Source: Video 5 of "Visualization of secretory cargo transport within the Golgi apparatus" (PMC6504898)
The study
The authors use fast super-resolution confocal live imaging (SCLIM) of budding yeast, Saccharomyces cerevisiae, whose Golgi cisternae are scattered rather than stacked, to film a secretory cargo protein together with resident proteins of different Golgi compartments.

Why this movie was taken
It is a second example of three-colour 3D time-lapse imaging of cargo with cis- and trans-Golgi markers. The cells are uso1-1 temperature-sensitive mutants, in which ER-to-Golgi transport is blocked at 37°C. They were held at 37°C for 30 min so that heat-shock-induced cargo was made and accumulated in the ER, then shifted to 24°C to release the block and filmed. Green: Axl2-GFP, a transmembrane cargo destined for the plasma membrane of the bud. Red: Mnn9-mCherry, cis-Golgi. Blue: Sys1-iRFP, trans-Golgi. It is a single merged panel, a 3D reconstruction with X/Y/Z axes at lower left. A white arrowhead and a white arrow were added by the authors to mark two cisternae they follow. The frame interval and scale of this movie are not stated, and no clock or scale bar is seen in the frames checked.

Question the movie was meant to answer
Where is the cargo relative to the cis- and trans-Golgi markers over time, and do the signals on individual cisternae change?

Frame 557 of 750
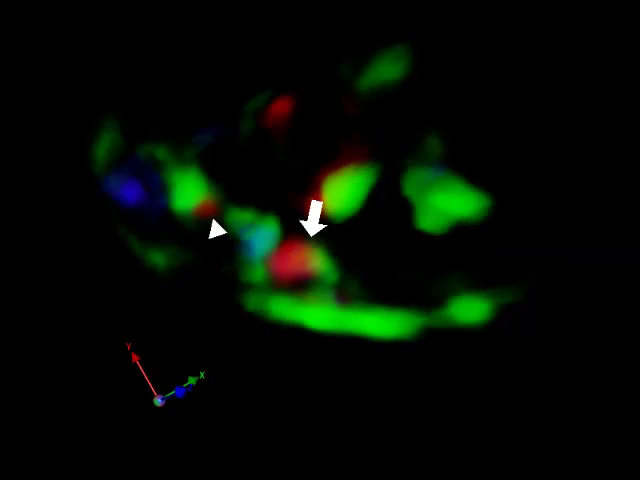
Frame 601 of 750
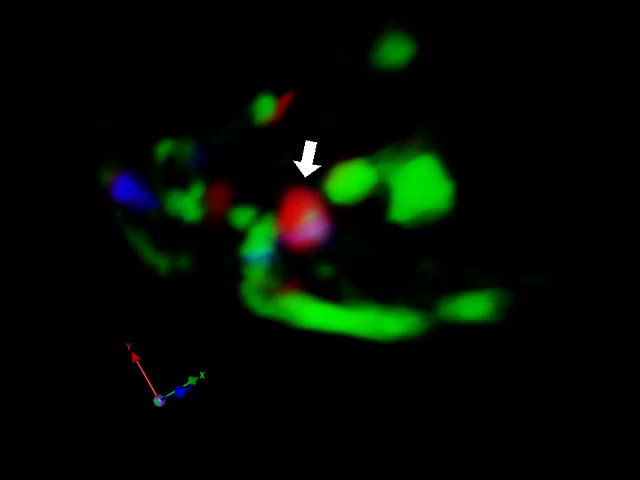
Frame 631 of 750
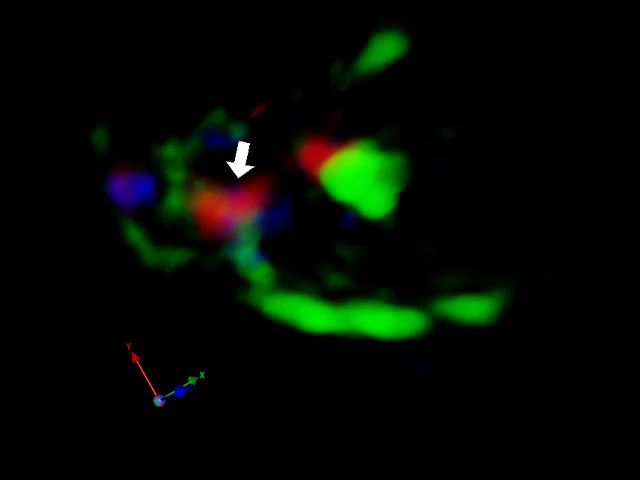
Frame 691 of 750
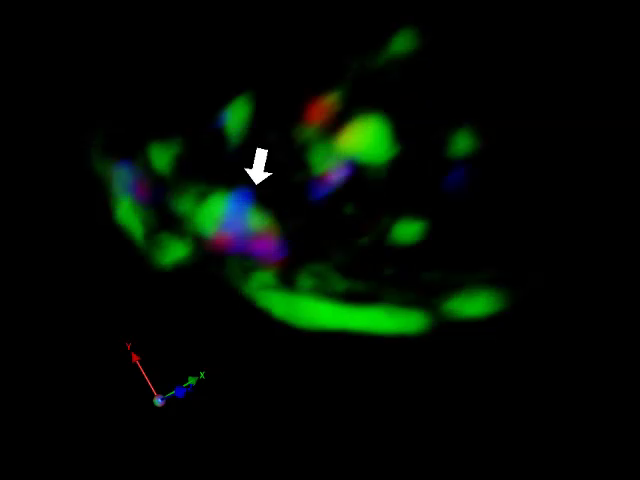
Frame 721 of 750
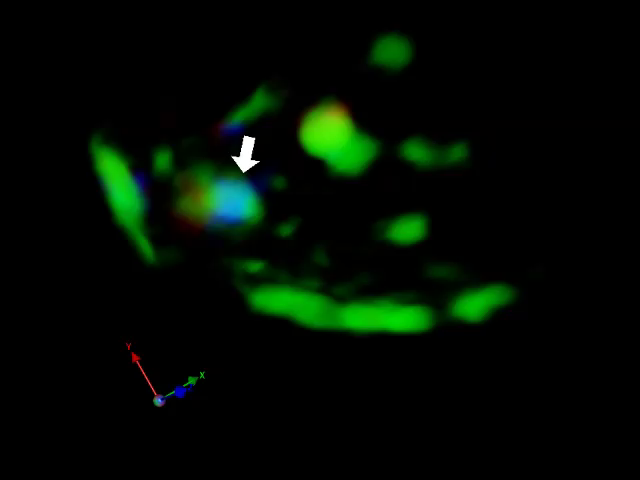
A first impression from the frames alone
Sys1 and cargo rise together in the marked cisterna as a neighbouring Sys1/Axl2 membrane disappears. Seen: at 631-638 the marked membrane is mainly Mnn9 with patchy Sys1 and thin Axl2, while a Sys1/Axl2 column lies next to it. At 679 all three signals overlap strongly in the marked cisterna and the column is gone. Mnn9 later recedes. Established: maturation by vesicle-mediated resident exchange does not by itself require a simultaneous cargo jump. Inference: the older cargo-bearing trans membrane may have fused with a maturing cisterna, so both cargo and trans residents may have arrived by fusion before Mnn9 was removed. That would make this second example a mixed fusion-maturation event and not a clean repeat of the first.

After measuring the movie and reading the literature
Neighbour too faint to explain late-Golgi marker rise
One yeast Golgi compartment gains a late-Golgi marker and cargo just as a neighbouring membrane disappears from view, but the neighbour appears to hold too little of the marker to explain the gain, and two other filmed compartments make a similar jump with no such neighbour.

The tests that would settle this cannot be run here: there are no raw volumes, and the view is not rotated during the event. What follows uses projected intensity, in which one body varies up to 1.7-fold with viewing angle.

The first reader saw a cis-Golgi cisterna gain the trans marker Sys1 and the cargo Axl2 as a neighbouring column vanished, and proposed that the two had fused. The observation is confirmed, in one event. Each time point is a held still, so it is one step between two volumes. Sys1 in the marked cisterna goes from 155 to 391 thousand grey levels, Axl2 from about 93-117 to 335, and the column disappears. Sys1 elsewhere falls, so the picture was not brightened.

Fusion as the main source of Sys1 is not supported. The column held 14-30% of the Sys1 gained in all 12 threshold and boundary choices. That gap is larger than the single error, though two worst-case errors together would nearly close it. Sys1 was also inside the marked cisterna in earlier volumes.

The stronger evidence is that a large one-step Sys1 rise occurs in 3 of 3 cisternae followed: this one, the arrowhead cisterna in the same movie (148 to 365) and Video 4 (187 to 687). A vanishing neighbour accompanies it in 1 of 3. The paper plots Sys1 rising as Mnn9 falls in nine events and five example traces.

Cargo is less clear. The column's Axl2 equals 60-72% of the gain, so part may have come from it. Against this, its green continues into the ER-like sheet, and the arrowhead cisterna also gains cargo, 109 to 179, without such a column. In Video 4, cargo halved in the Sys1 step and rose later, so a joint rise is seen in 2 of 3, not in all.

The route of Sys1, the source of cargo and the identity of the column are untested. The source paper already describes maturation of this cisterna after contact with the ER, and names contact between cisternae and added cargo entry as open matters. PMC5047698 had seen Sys1 spread over early cisternae. What is left is one unreported neighbour and a possible share of cargo: an ordinary event with an open detail.

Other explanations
A. Fusion supplied most of the Sys1 and cargo (about 8%). For: timing, contact, 1 of 1. Against: Sys1 shortfall of at least threefold in nominal sums, reduced to near nothing only if both errors are worst-case.
B. Maturation supplied the Sys1, and fusion or a brief connection with the older cisterna supplied part of the cargo (about 14%). For: column Axl2 is 60-72% of the gain. Against: the column's green runs on from the ER-like sheet and part may be ER; another green patch lies at the upper left at 661; the arrowhead cisterna gains cargo with no such column.
C. The column only moved in depth or was hidden, and the Sys1 rise is unrelated (counted within the main explanation for Sys1; not testable).
D. Cargo came from the ER through the green link. Plausible, since the legend says this cisterna captured cargo from the ER, but untested; compatible with the main explanation.
E. Render or display artefact large enough to make the step (about 8%). Against: the rest of the blue channel falls and the view is fixed. Per-volume scaling is not documented.

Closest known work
Nearest: PMC6504898 (source, opened). Same exchange of Sys1 for Mnn9 with cargo kept, and contact between cisternae raised in general. Left over: only the unreported column beside one cisterna and its sums.
PMC5047698 (opened). Same: Sys1 starts as small puncta on an early cisterna and spreads; occasional tubular connections. Differs: no cargo or vanishing neighbour in the passages read.
PMC8999060 (opened). Review arguing that yeast Golgi compartments can fuse. Differs: no live accounting of a pair in the passages read.
PMC10950332 (opened). ERGIC maturation and ER contact; no cisterna-cisterna fusion found with the words searched.
PMC3874789 and PMC3996532: not in the open collection, not compared.

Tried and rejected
Fusion as main Sys1 source: not supported by 12 of 12 threshold and boundary choices, with the error limit stated. Display gain and view change: not supported. Video 4 as a control for a joint Sys1-cargo rise: withdrawn, because its cargo fell in the Sys1 step. A steady fall of Sys1 in the older cisterna: weakened to a fall with interruptions (365 at 241, 187 at 271, 266 at 301, 138 at 421; column 119, 62, 54), partly dependent on view. A Sys1 bridge between the two cisternae at 273-603: gaps or faint links only, not claimed.

